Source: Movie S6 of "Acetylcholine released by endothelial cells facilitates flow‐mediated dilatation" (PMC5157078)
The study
The authors cut open arteries from male Sprague-Dawley rats, pin them flat with the inner surface exposed, and image calcium in about 150 cells of the intact endothelium at once, testing which channels, receptors and stores take part in the response to flow.

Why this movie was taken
It belongs to control experiments on TRPV4, a calcium-permeable channel, which check the action of a channel blocker (ruthenium red) against a direct TRPV4 activator. Here a carotid artery endothelium receives the selective TRPV4 agonist GSK1016790A (label: 30 nM GSK); no blocker is labelled. Cells are loaded with the calcium dye Cal-520 (greyscale, brighter when calcium rises). Wide-field fluorescence; the paper gives 10 images per second. Activation begins at t = 20 s. Clock at top right, in seconds. Scale bar 50 µm. The large red box at lower left appears to enlarge the small red box. In the last frame labels and boxes are also dimmed, probably a fade-out added in editing.

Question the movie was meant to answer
Does calcium in the endothelial cells change when the TRPV4 agonist is given and, if so, when, where and how far?

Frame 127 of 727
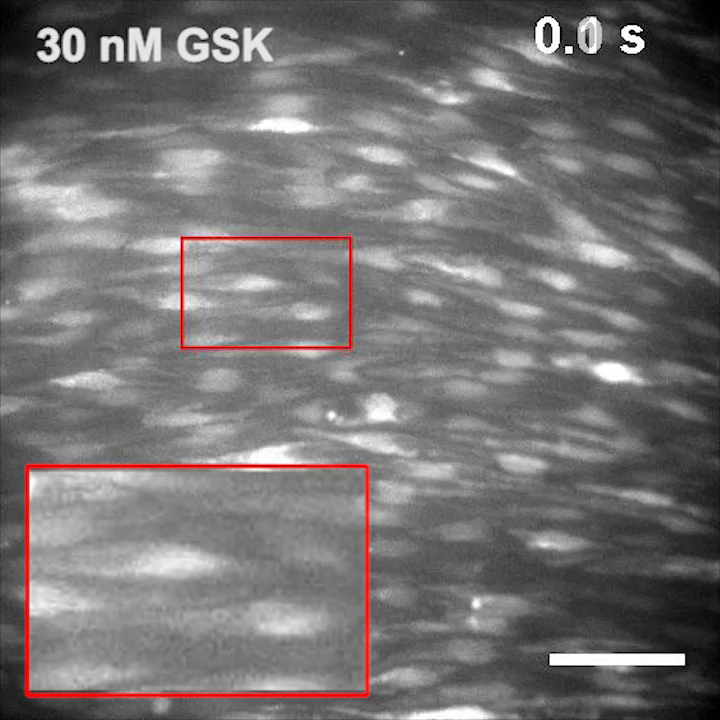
This is the intact endothelium of a rat carotid artery, the single layer of cells that lines the lumen, senses blood flow and agonists, and signals to the smooth muscle beneath. The cells are elongated and lie roughly parallel, as arterial endothelium does along the direction of flow. From other work, these cells hold cytosolic calcium near 100 nM against a far higher level outside and in the endoplasmic reticulum. Calcium can rise by entry through plasma membrane channels or by release from the store through IP3 receptors, and the rise drives nitric oxide production and potassium channel opening, which relax the artery. TRPV4 is one such entry channel, and GSK1016790A will open it directly, without flow, so the movie asks whether these cells carry functional TRPV4.

At 0.1 s, about 20 s before activation, the layer is at its baseline. Cal-520 signal is modest in most cells and strongest in an oval central region, probably the thick, nucleus-containing part, while the thin margins merge with their neighbours. A few cells are much brighter; with a single-wavelength dye this could mean higher resting calcium, heavier dye loading or damage, and one frame cannot separate these. Each cell therefore has to be compared with its own starting level.

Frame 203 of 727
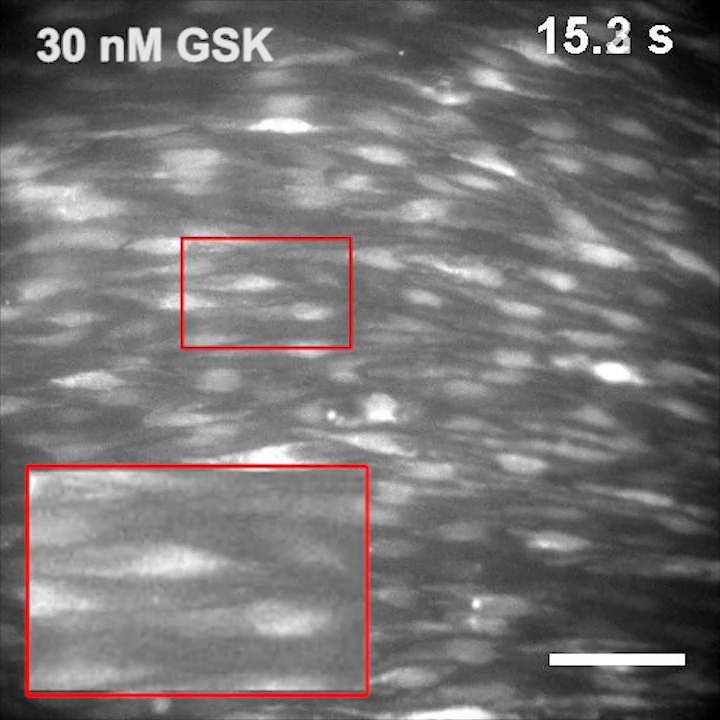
The endothelium stays close to rest through 15 s, about 5 s before activation: no calcium wave passes between cells, and the enlarged area is quiet. One cell left of the scale bar gives a faint, brief rise of about 5% near 6 s, and a small cell at mid-right is just starting to brighten at 15 s, so the untreated layer is not completely silent. In most cells calcium entry and leak from the store are probably balanced by the pumps that return calcium to the endoplasmic reticulum or export it. If TRPV4 channels are present, their resting activity is too low or too local to shift Cal-520 signal visibly; small openings near the membrane could be missed in wide-field images.

The few very bright cells also hold their level, which argues against their having been caught in a brief calcium spike, but uneven dye loading, damage or steadily raised calcium all remain possible. This baseline shows no measurable dye bleaching or tissue movement, so a later rise within a cell can be read against its own start.

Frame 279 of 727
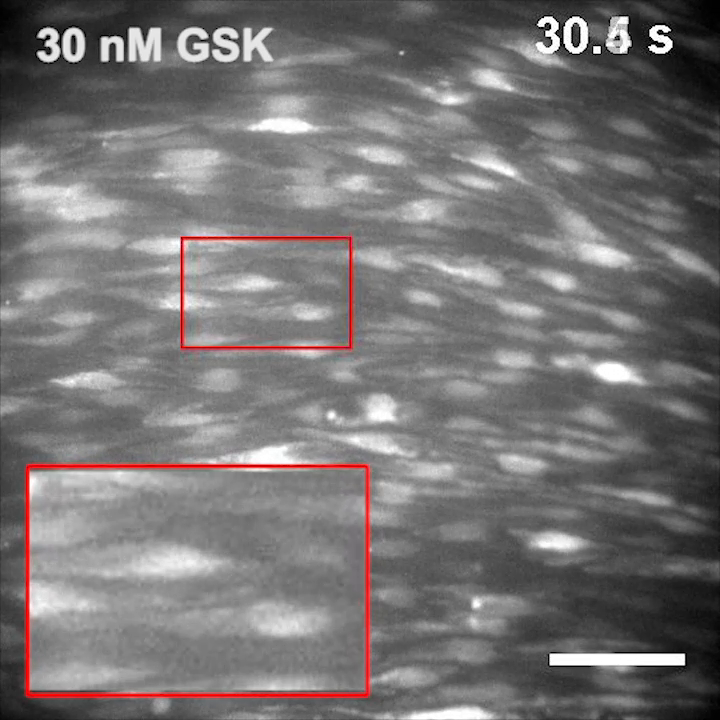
The endothelium now shows scattered single-cell calcium rises, one strong and several weak, and the first of them begins before the agonist. A small cell at mid-right starts to brighten at about 15 s, is nearly 30% above its start by 17 s, stays up until about 26 s and has cleared by 30 s. Because this precedes activation at 20 s, it is probably spontaneous; in other carotid endothelium, spontaneous release events also stay confined to single cells (PMC4836367). A cell up and to the right of the enlarged area gives another weak rise that peaks near 21 s.

The strongest response comes about 7 s after activation. The cell just above the scale bar holds its baseline until about 26.5 s, gains more than 70% within about 1 s, and has lost half of that rise by 30 s, so pumps are already clearing it. A cell at the right edge rises weakly at almost the same moment, far enough away to make direct spread unlikely. Such a fast rise suits store release through IP3 receptors, perhaps triggered by TRPV4 entry, but with spontaneous activity already present one transient cannot be assigned to the agonist. Most cells, including those in the enlarged area, have not yet responded.

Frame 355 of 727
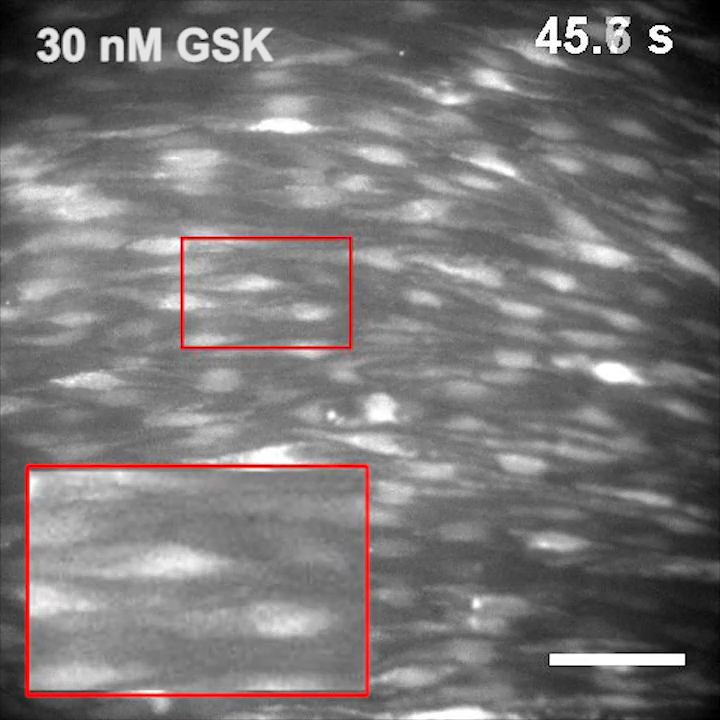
The endothelium is still responding one cell at a time, but transients become more frequent, with a small burst at 36–40 s, up to 20 s after activation began. A cell just outside the enlarged area, toward the lower left, peaks near 37 s. An elongated structure at the left edge then roughly doubles its signal at 37–38 s, and the rise travels along it for about 14 µm in little over a second before fading; this is either a wave within one long cell or a step into its neighbour. The cell at the lower left of the enlarged area fires at 40 s and is close to its start by 45.6 s. A cell left of the scale bar rises by about 40% at the same time and clears only partly.

Most responders lower their calcium within several seconds, probably by pumping it into the endoplasmic reticulum and out of the cell. Apart from the left-edge event, neighbours stay quiet. Fast bursts and a travelling front suit IP3 receptor release, perhaps triggered by slight TRPV4 entry, better than a sustained influx. The growing number of active cells makes an agonist effect more likely than before, but most cells have not visibly responded.

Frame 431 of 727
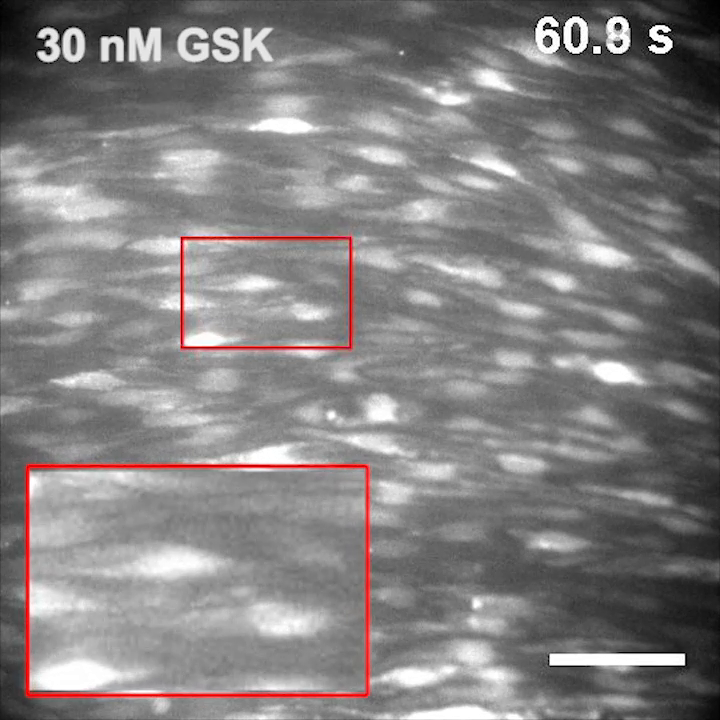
The endothelium now moves beyond isolated transients: a small group of cells left of the scale bar begins to hold its calcium high, while another cell oscillates. The grouped cells give small transients at 47–48 s, then climb from about 52 s without clearing; by 58 s one has risen to more than 2.5 times its starting signal and two portions beside it to about 1.7–2 times, and all stay up at 60.8 s. Their calcium therefore became sustained roughly 32 s after activation began, probably because TRPV4 entry there outpaces the pumps. Closely similar timing among them could reflect similar sensitivity or gap-junction coupling.

The cell at the lower left of the enlarged area does not simply rest between its large events: it gives a smaller transient near 50 s, dips by 56 s, and fires strongly again at about 59 s. With the peak at 40 s this makes three events about 10 s apart, which suggests a store that refills and IP3 receptors re-excited by continuing calcium entry. An elongated cell below the enlarged area also brightens by 60.8 s. About a tenth of the layer is now more than 25% above its own start, so an agonist effect is more probable than spontaneous activity alone.

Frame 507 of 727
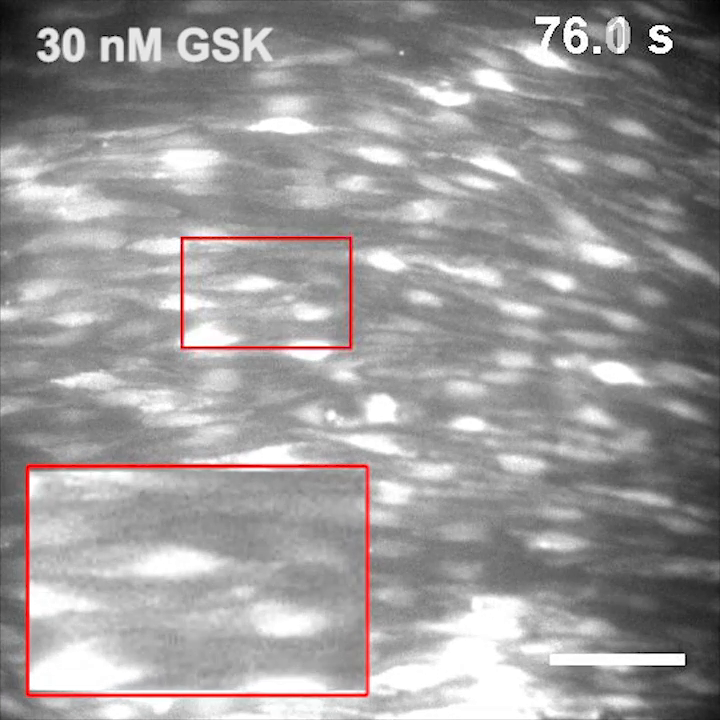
The endothelium spreads its sustained calcium elevation outward from the group left of the scale bar. A further cell there reaches saturation by about 64 s, adjoining cells join over the next 12 s, and by 76 s they merge into one patch that hides cell borders and peak calcium. Such a lasting rise suggests TRPV4 entry outpaces the pumps, with store release probably adding to it. The slow, stepwise growth could reflect gap-junction spread or neighbours crossing threshold separately.

The repeat responder in the enlarged area keeps oscillating, with peaks near 68 and 76 s and a partial recovery near 73 s. Its events are now 8–9 s apart and each trough lies higher than the last, so it clears less between releases, probably because steady entry is growing beneath the repeated store release. Scattered cells also join: one in mid-field at about 72 s, others right of the enlarged area and under the clock by 76 s. Between about 73 and 77 s the whole layer brightens together by 5–6%, and by 76 s more than half of it is at least 25% above its own start. This broad recruitment favours an agonist effect, though scattered light contributes.

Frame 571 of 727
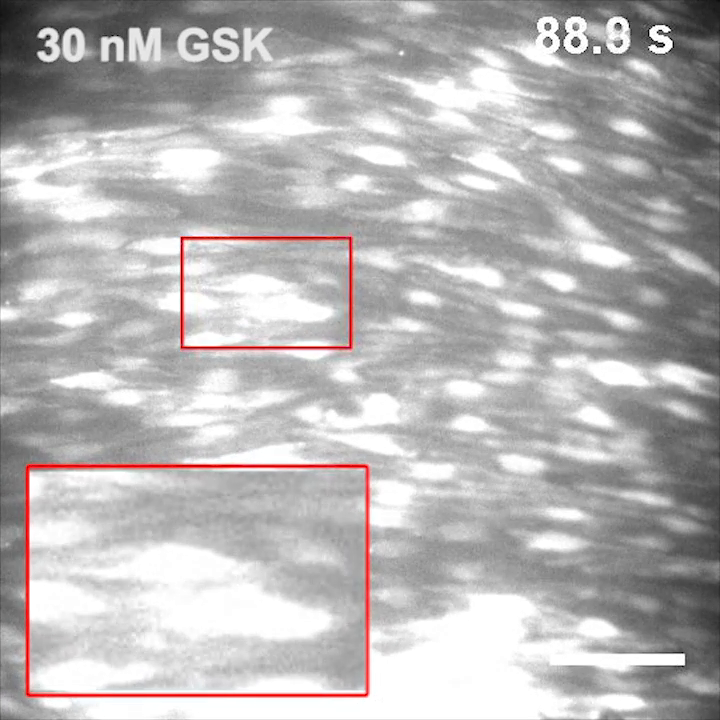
The endothelium now recruits many more cells at once, and calcium stays high in a growing share of them, about 69 s after activation began. In the enlarged area, the cell at right gradually brightens to about 82 s. Adjoining cells then join within about 2 s, and by 86.9 s they form one bright patch. The patch left of the scale bar also expands toward it, while cells at upper left and below the clock brighten separately. No single front crosses the layer, so widespread TRPV4 opening is probable, with local gap-junction coupling perhaps helping neighbours rise together.

Oscillation persists on top of the rising calcium. The repeat responder peaks near 76, 81 and 85 s, its interval shortening from about 8 s to about 4 s, while its troughs climb until little separates them from the peaks. A mid-field cell also dips between 80 and 86 s and recovers. Faster, shallower oscillations on a rising baseline are what growing calcium entry into a cell with excitable stores would produce, although saturation clips the peaks and exaggerates the flattening. By 88.9 s about 95% of the layer is more than 25% above its own start, partly from scattered light.

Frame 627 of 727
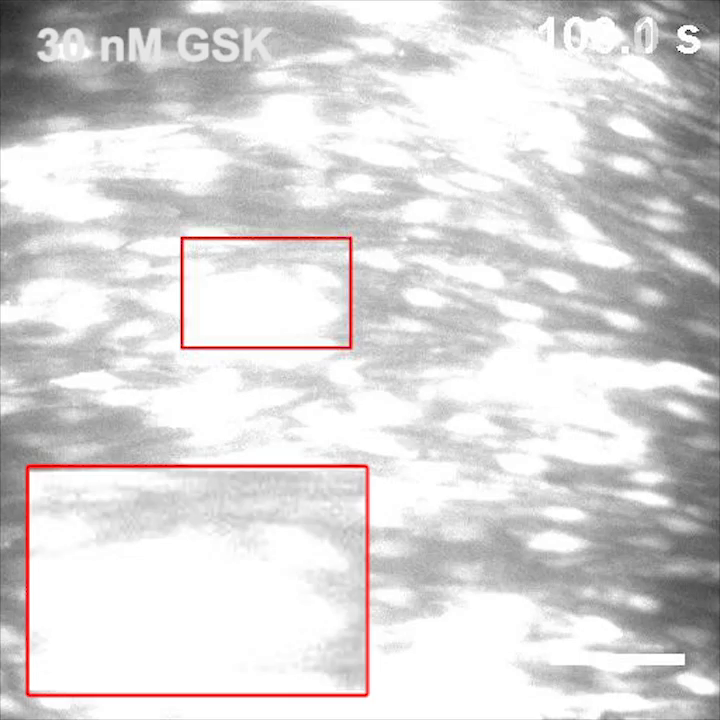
The endothelium now shifts to a shared, sustained calcium rise, about 80 s after activation began. Several clusters grow outward together: cells around the earlier bright patch in the enlarged area join until, by about 98 s, only its upper strip and right margin stay dimmer. The group below the clock expands sharply around 94–96 s, a separate group at mid-right lights up from about 94 s, and cells below the enlarged area merge by 100 s. The repeat responder reaches saturation by about 94 s, so whether it still oscillates cannot be judged.

Continuing TRPV4 entry probably now exceeds what the pumps can remove. Growth from several centres suits widespread channel opening, with coupling or shared sensitivity enlarging each cluster. Cells at the right edge and upper left look less responsive only because they started dim: by 100 s their signal is about 2.6 and 2 times its start. Scattered light adds to this, but cell bodies there also stand out more from their margins, which even glare would not cause. Dimmer cells still clear calcium: close above the right half of the scale bar, one cell brightens by about 98 s, its neighbour peaks near 99 s, and the neighbour falls within about 2 s, as if the rise passed between them.

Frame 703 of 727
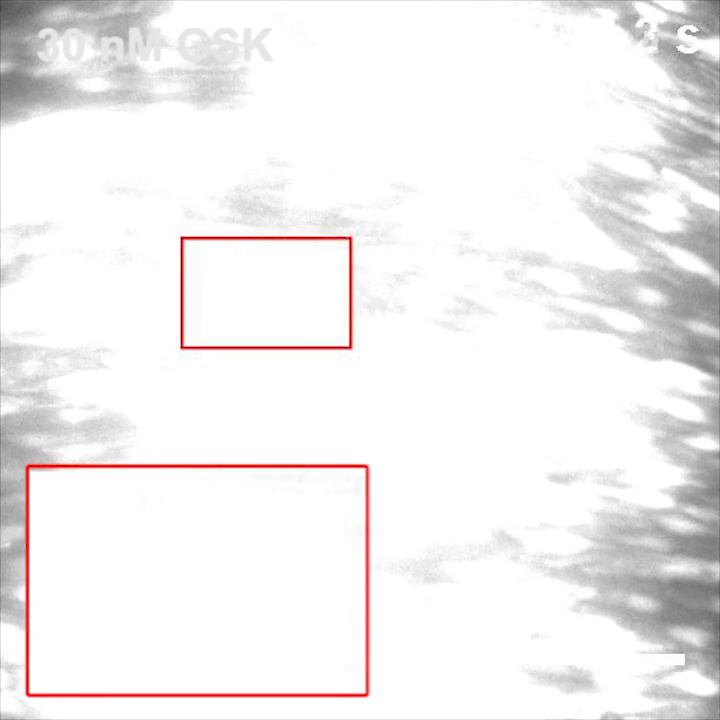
The endothelium now carries a sustained calcium rise through nearly the whole central sheet, about 95 s after activation began. Between 100 and about 108 s the cells still lagging in the enlarged area, along its upper strip and right margin, reach saturation, and the groups below the clock, at mid-right and beneath the enlarged area fuse. The last dim cells in the middle, mostly just above the enlarged area, then brighten more gradually to about 115 s. Saturation grows from about a third of the layer to nearly three quarters.

Gaps filling between several centres again favour widespread TRPV4 opening over a single wave. In other work, calcium-calmodulin potentiates TRPV4 before slower inactivation sets in (PMC2867956), which might help the rise accelerate. Toward the right edge, where the signal is not saturated, cells keep firing transients on a rising baseline: one peaks near 103 s, and the neighbouring pair above the scale bar fires again near 111 s, about 12 s after its last event. Store release therefore probably continues beneath the sustained entry, and similar oscillations may be hidden in the saturated centre. Scattered light adds to the uniform glare there, so it does not prove that every central cell responded, nor can a plateau be read.

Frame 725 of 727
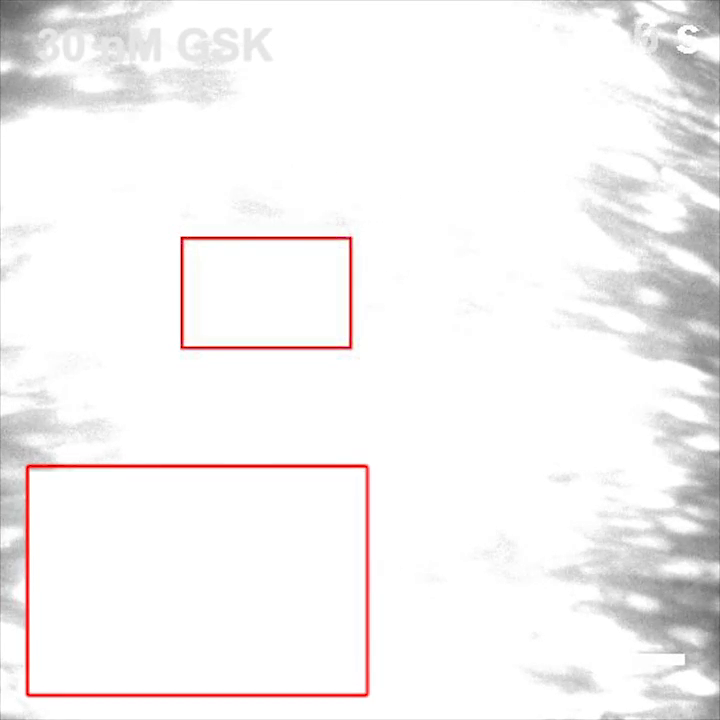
The endothelium is still raising calcium as the recording nears its end, about 100 s after activation began. Over roughly 4 s, the remaining dim cells above and to the right of the enlarged area and below mid-right fade smoothly into the bright sheet. The right edge gains about 5%, and the left margin and upper left about 10%, while one right-edge cell still gives a small transient near 118 s. This rise probably reflects TRPV4 entry still exceeding calcium removal, although scattered light could account for part of it. The edge cells have responded too: at the right edge and upper left the signal is now about 3.5 times its start, and the contrast between cell bodies and margins has grown at least 1.5-fold, which even glare would not produce.

The agonist period therefore runs from near-quiet baseline through single transients and accelerating oscillations to shared, lasting elevation, strong evidence that most of these cells respond to GSK1016790A. That TRPV4 carries the response rests on the agonist's selectivity, since no blocker is labelled here; in cultured human endothelium the same dose gives a sustained rise that TRPV4 blockers blunt (PMC7845413). The layer's mean signal has more than doubled, but saturation makes this a lower limit and hides any plateau.

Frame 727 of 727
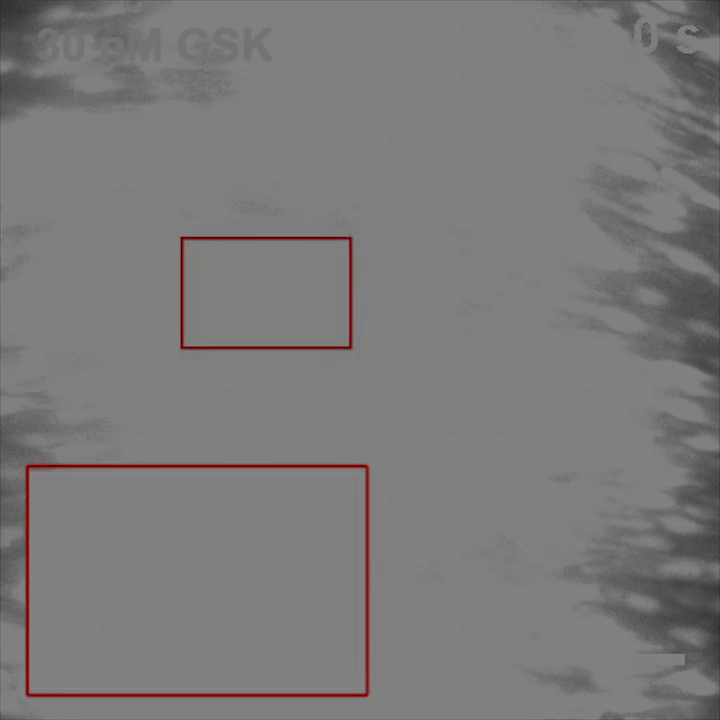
The endothelium does not visibly change over the last fraction of a second, and its calcium stays high about 100 s after activation began. The sudden darkening is a fade added in editing, since the labels and boxes dim along with the cells. It is also too fast and uniform to be calcium clearance, which took individual cells several seconds earlier in the movie. Beneath the fade, the central sheet is still evenly saturated, and the cells along the right edge keep the same bright central regions and dimmer margins.

The recording therefore ends with no sign of recovery, probably because TRPV4 entry still matches or exceeds removal. Whether calcium would level off, fall through channel desensitisation, or climb to a damaging overload cannot be judged. In other work, strong TRPV4 activation drives nitric oxide production and potassium channel opening, but prolonged activation can injure endothelium; neither outcome is measured here.

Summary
The arterial endothelium is a single cell sheet that converts flow and chemical signals into calcium, which then drives relaxation of the muscle beneath. TRPV4 can admit calcium across the plasma membrane, IP3 receptors can release it from the endoplasmic reticulum, and pumps remove it. The sheet was nearly quiet before activation at 20 s, although one cell gave a modest rise from 15 s. From about 26 s stronger single-cell transients appeared and became more frequent, most without spreading. One cell oscillated, with peaks at about 40, 50, 59, 68, 76, 81 and 85 s, faster and with higher troughs each time until it saturated. From about 52 s a group left of the scale bar stopped clearing its calcium, and by 76 s it formed a sustained patch. Between about 80 and 108 s further clusters arose at several centres, grew and fused; by 115 s nearly the whole central sheet was saturated. Dimmer cells near the right edge kept firing transients on a rising baseline. No recovery of the layer was visible by 120 s. Probably TRPV4 entry first triggered store release, then exceeded what the pumps could remove.

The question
Yes, endothelial calcium rises after the TRPV4 agonist. The movie answers when and where fairly clearly, but how far only as a lower limit. Near-quiet baseline (frames 127 and 203) gives way to scattered transients (279 and 355), the first sustained group and an oscillating cell (431), a merged patch (507), merging clusters (571 and 627) and elevation across most of the central sheet (703 and 725). About a tenth of the layer is more than 25% above its own start at 61 s, over half at 76 s and about 95% at 89 s. The mean signal ends at least 2.4 times its start. Cells at the right edge and upper left start dim but also rise, to about 3.5 times their start, scattered light included. Saturation hides the central peak and any plateau. Attribution to TRPV4 rests on the agonist's selectivity: no vehicle or blocker is shown, and the rise before activation shows that the earliest weak transients can be spontaneous.

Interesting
Transients came before sustained elevation, and one cell oscillated with an interval that shortened from about 10 s to about 4 s on a rising baseline. This could mean that growing TRPV4 entry re-excites IP3 receptors before entry dominates. I am confident of the sequence, less so of the mechanism. In cultured endothelium the response to the same dose is lost without external calcium (PMC7845413), and TRPV4 events are thought to trigger store release in intact arteries (PMC7139994). Store depletion or IP3 receptor block before the agonist would separate entry from release here.

The first sustained group appeared about 32 s after activation, and broad recruitment followed 20–25 s later, then accelerated. Slow agonist delivery or calcium-dependent potentiation of TRPV4 (PMC2867956) could explain this; I cannot choose between them. A tracer dye in the perfusate would time delivery, and calmodulin inhibition would test potentiation.

Clusters grew from several centres while most early transients stayed within single cells; later, two neighbours fired one after the other. Carotid endothelium does contain clusters of similarly sensitive cells for acetylcholine (PMC4836367), so neighbours may share sensitivity, or gap junctions may matter only once calcium stays high. I am confident of the clustering, though glare exaggerates its extent, and unsure of the cause. Gap-junction block, lower exposure with a lower-affinity dye, and mapping TRPV4 by antibody in the same cells would help.

